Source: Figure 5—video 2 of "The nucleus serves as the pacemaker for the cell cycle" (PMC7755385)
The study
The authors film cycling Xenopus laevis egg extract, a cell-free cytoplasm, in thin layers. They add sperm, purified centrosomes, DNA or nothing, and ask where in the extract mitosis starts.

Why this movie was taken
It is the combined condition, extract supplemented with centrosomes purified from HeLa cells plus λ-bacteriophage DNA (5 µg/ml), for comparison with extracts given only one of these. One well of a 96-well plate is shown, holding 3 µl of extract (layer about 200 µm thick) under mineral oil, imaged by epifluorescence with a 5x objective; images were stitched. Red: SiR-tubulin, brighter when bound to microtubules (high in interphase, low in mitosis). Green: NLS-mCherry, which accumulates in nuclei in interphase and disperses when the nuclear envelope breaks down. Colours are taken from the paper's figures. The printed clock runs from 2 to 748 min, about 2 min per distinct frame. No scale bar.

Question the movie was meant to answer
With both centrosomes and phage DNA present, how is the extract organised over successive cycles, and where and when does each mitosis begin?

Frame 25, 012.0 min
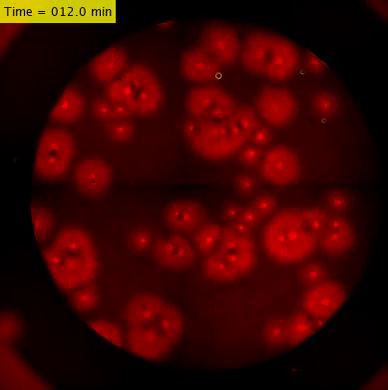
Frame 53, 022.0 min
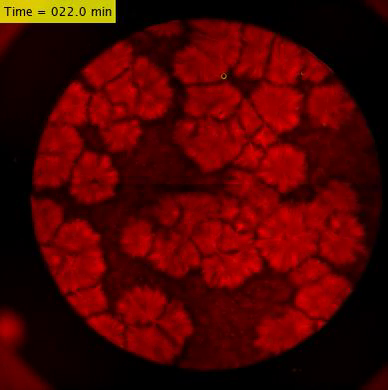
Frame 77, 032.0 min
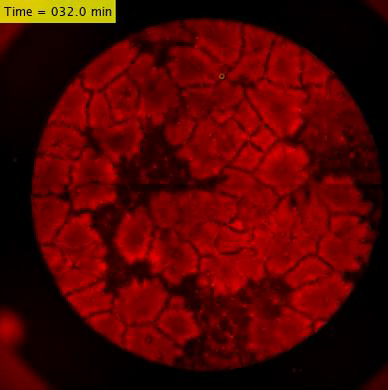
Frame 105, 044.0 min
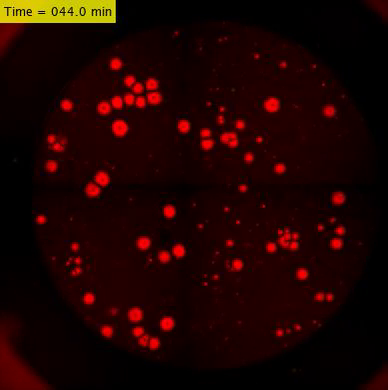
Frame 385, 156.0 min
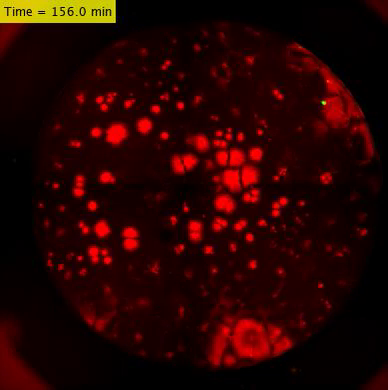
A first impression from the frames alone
The persistently late mitotic zones are edge sectors that were poor in asters from the first interphase. Seen: at 12-32 min the large aster-free gaps include the lower edge and the right/upper-right edge. These sectors remain aster-poor at 86 and 130 min and fill last at 172-258 min; from 116 min they are also the last to enter mitosis. The first mitosis did not show this lag clearly, since crowded central asters persisted longest. Inference: uneven initial centrosome seeding may have left a lasting phase pattern, so centrosomes could shape where mitosis is late even if nuclei specify where it starts. A counterexample is the left-of-centre gap at 22-32 min, which later lies in an early region; low aster density may matter only near the edge, or temperature, oil or oxygen at the edge may be the real cause.

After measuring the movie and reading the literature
Late mitotic zones only loosely match aster-poor zones
In this one well of frog egg extract the bottom and upper-right edges enter mitosis late cycle after cycle, but only one of the two clearly began with few asters, and distance from the previous cycle's starting points, not initial aster spacing, predicts lateness from the third mitosis on.

The test that matters most went against the reader's idea, so it comes first. If early aster gaps left a lasting lag, distance from the first asters should keep predicting late mitosis at equal distance from the edge. It does so in one of seven later cycles: the second (rho -0.44, p 0.02), with a borderline third, then nothing significant. Once distance from the previous cycle's starting points is included, aster distance adds almost nothing from mitosis 3 on.

What is seen is real. After repeated frames are removed, the map of mitotic timing is inherited from the second mitosis on, and in eight of eight transitions the latest 15% overlaps the next cycle's by 62-90%. The bottom lags 3 min at mitosis 2 and 14 min at mitosis 10; the upper right joins from mitosis 3. Nuclear-marker loss confirms this at mitoses 9 and 10 only; in six earlier ones it agrees poorly.

The spatial match is weak. Only the bottom is both aster-poor and clearly late. The right gap lags modestly, the left-of-centre gap is never clearly late, and the late upper-right sector was the best-organised region measured.

Starting points of one mitosis, spread outward at the published wave speed, predict the next in eight of eight transitions (rho 0.50-0.91) and fail for the first. Because the foci recur, this partly restates stability. What makes a focus is not shown: distance from visible nuclei is a weak predictor, against a simple nuclear account, though the paper's own analysis marks foci as nuclear.

Other wells: stable late zones occur in five of five, two of them without added centrosomes, and are clearly at the edge in three of five. In the aphidicolin well, edge points farthest from asters are early by 5-13 min because of an edge source. In the centrosome-only well the aster effect lasts to mitosis 3 or 4, then fades; that is partial support for the reader. The latest zones point right or lower right in three of six wells, so a plate gradient may contribute and cannot be settled here.

Figure 5E plots these late edges, by eye from this same well. Figure 1 supplement 1 and Figure 3A show equivalent zones elsewhere. Nolet and colleagues, opened, place pacemakers at nuclei or boundaries in tubes. What is left as new is a one-to-two-minute head start near asters at mitosis 2, seen in three of three centrosome-containing wells but sensitive to the timing measure; part may be a tubulin read-out effect. Its cause is untested.

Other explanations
1. Initial aster scarcity sets a lasting lag (reader's idea; about 8%). For: bottom sector; M2 association; persistence to M3-M4 in the centrosome-only well. Against: no independent seed effect from M3 here; aster-rich upper right becomes late; left gap never late; in the aphidicolin well outer pixels farthest from seeds are 5-13 min EARLY at M4-M7 because of an edge source.
2. Edge or plate gradient (about 20% as a contributor). For: radius carries weight at M3-M5; the latest pixels point right or lower right in 3 of 6 wells, this one, DNA only, and no additions. Against: they point lower left in the aphidicolin well, move from upper right to lower left in the centrosome-only well, and are not at the edge in the sperm well. Plate positions are unknown, so this cannot be settled.
3. Read-out bias behind the M2 effect (about 40% for that effect only): aster centres lose tubulin early and poor areas refill late. In the aphidicolin well the association falls from -0.38 to -0.08 with the steepest-drop measure and in the centrosome-only well from -0.50 to -0.25; here it stays (-0.37).
4. Drift, seams or repeated frames: unlikely; zones are visible by eye, off the seams, and matched by NLS loss at M9-M10.

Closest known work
PMC7755385 (source paper, opened): same well and same late zones plotted in Fig 5E, with entrainment by strong sources; does not test initial aster gaps.
PMC7314552, Nolet et al. 2020 (opened by keyword passages): nuclei and geometry set pacemaker position, inside or at the boundary, without needing centrosomes; Teflon tubes, aster gaps not tested in the passages read.
PMC11237086 and PMC5207775 (openings only): trigger-wave speed; aster growth as waves.
Left as new: only the small, transient M2 association with aster distance. Six keyword searches found no paper on it, which is a limited test.

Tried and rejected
Tubulin at 12, 22, 32 min and aster distance at 46 min as predictors: the M2 association, plus a few nominal later hits (32 min map, M6-M7, p 0.03) that seed distance does not share. At M1 the sign is reversed in 2 of 3 centrosome-containing wells (nearer asters is later), so no single density rule holds. Nuclear counts per sector and nuclear distance: weak. First entry maps of other movies had window errors and were replaced; one movie still loses up to a third of pixels late. Some of the 71 seeds are faint and uncertain. Not possible here: a microtubule-independent early readout, plate positions, further wells of this condition.

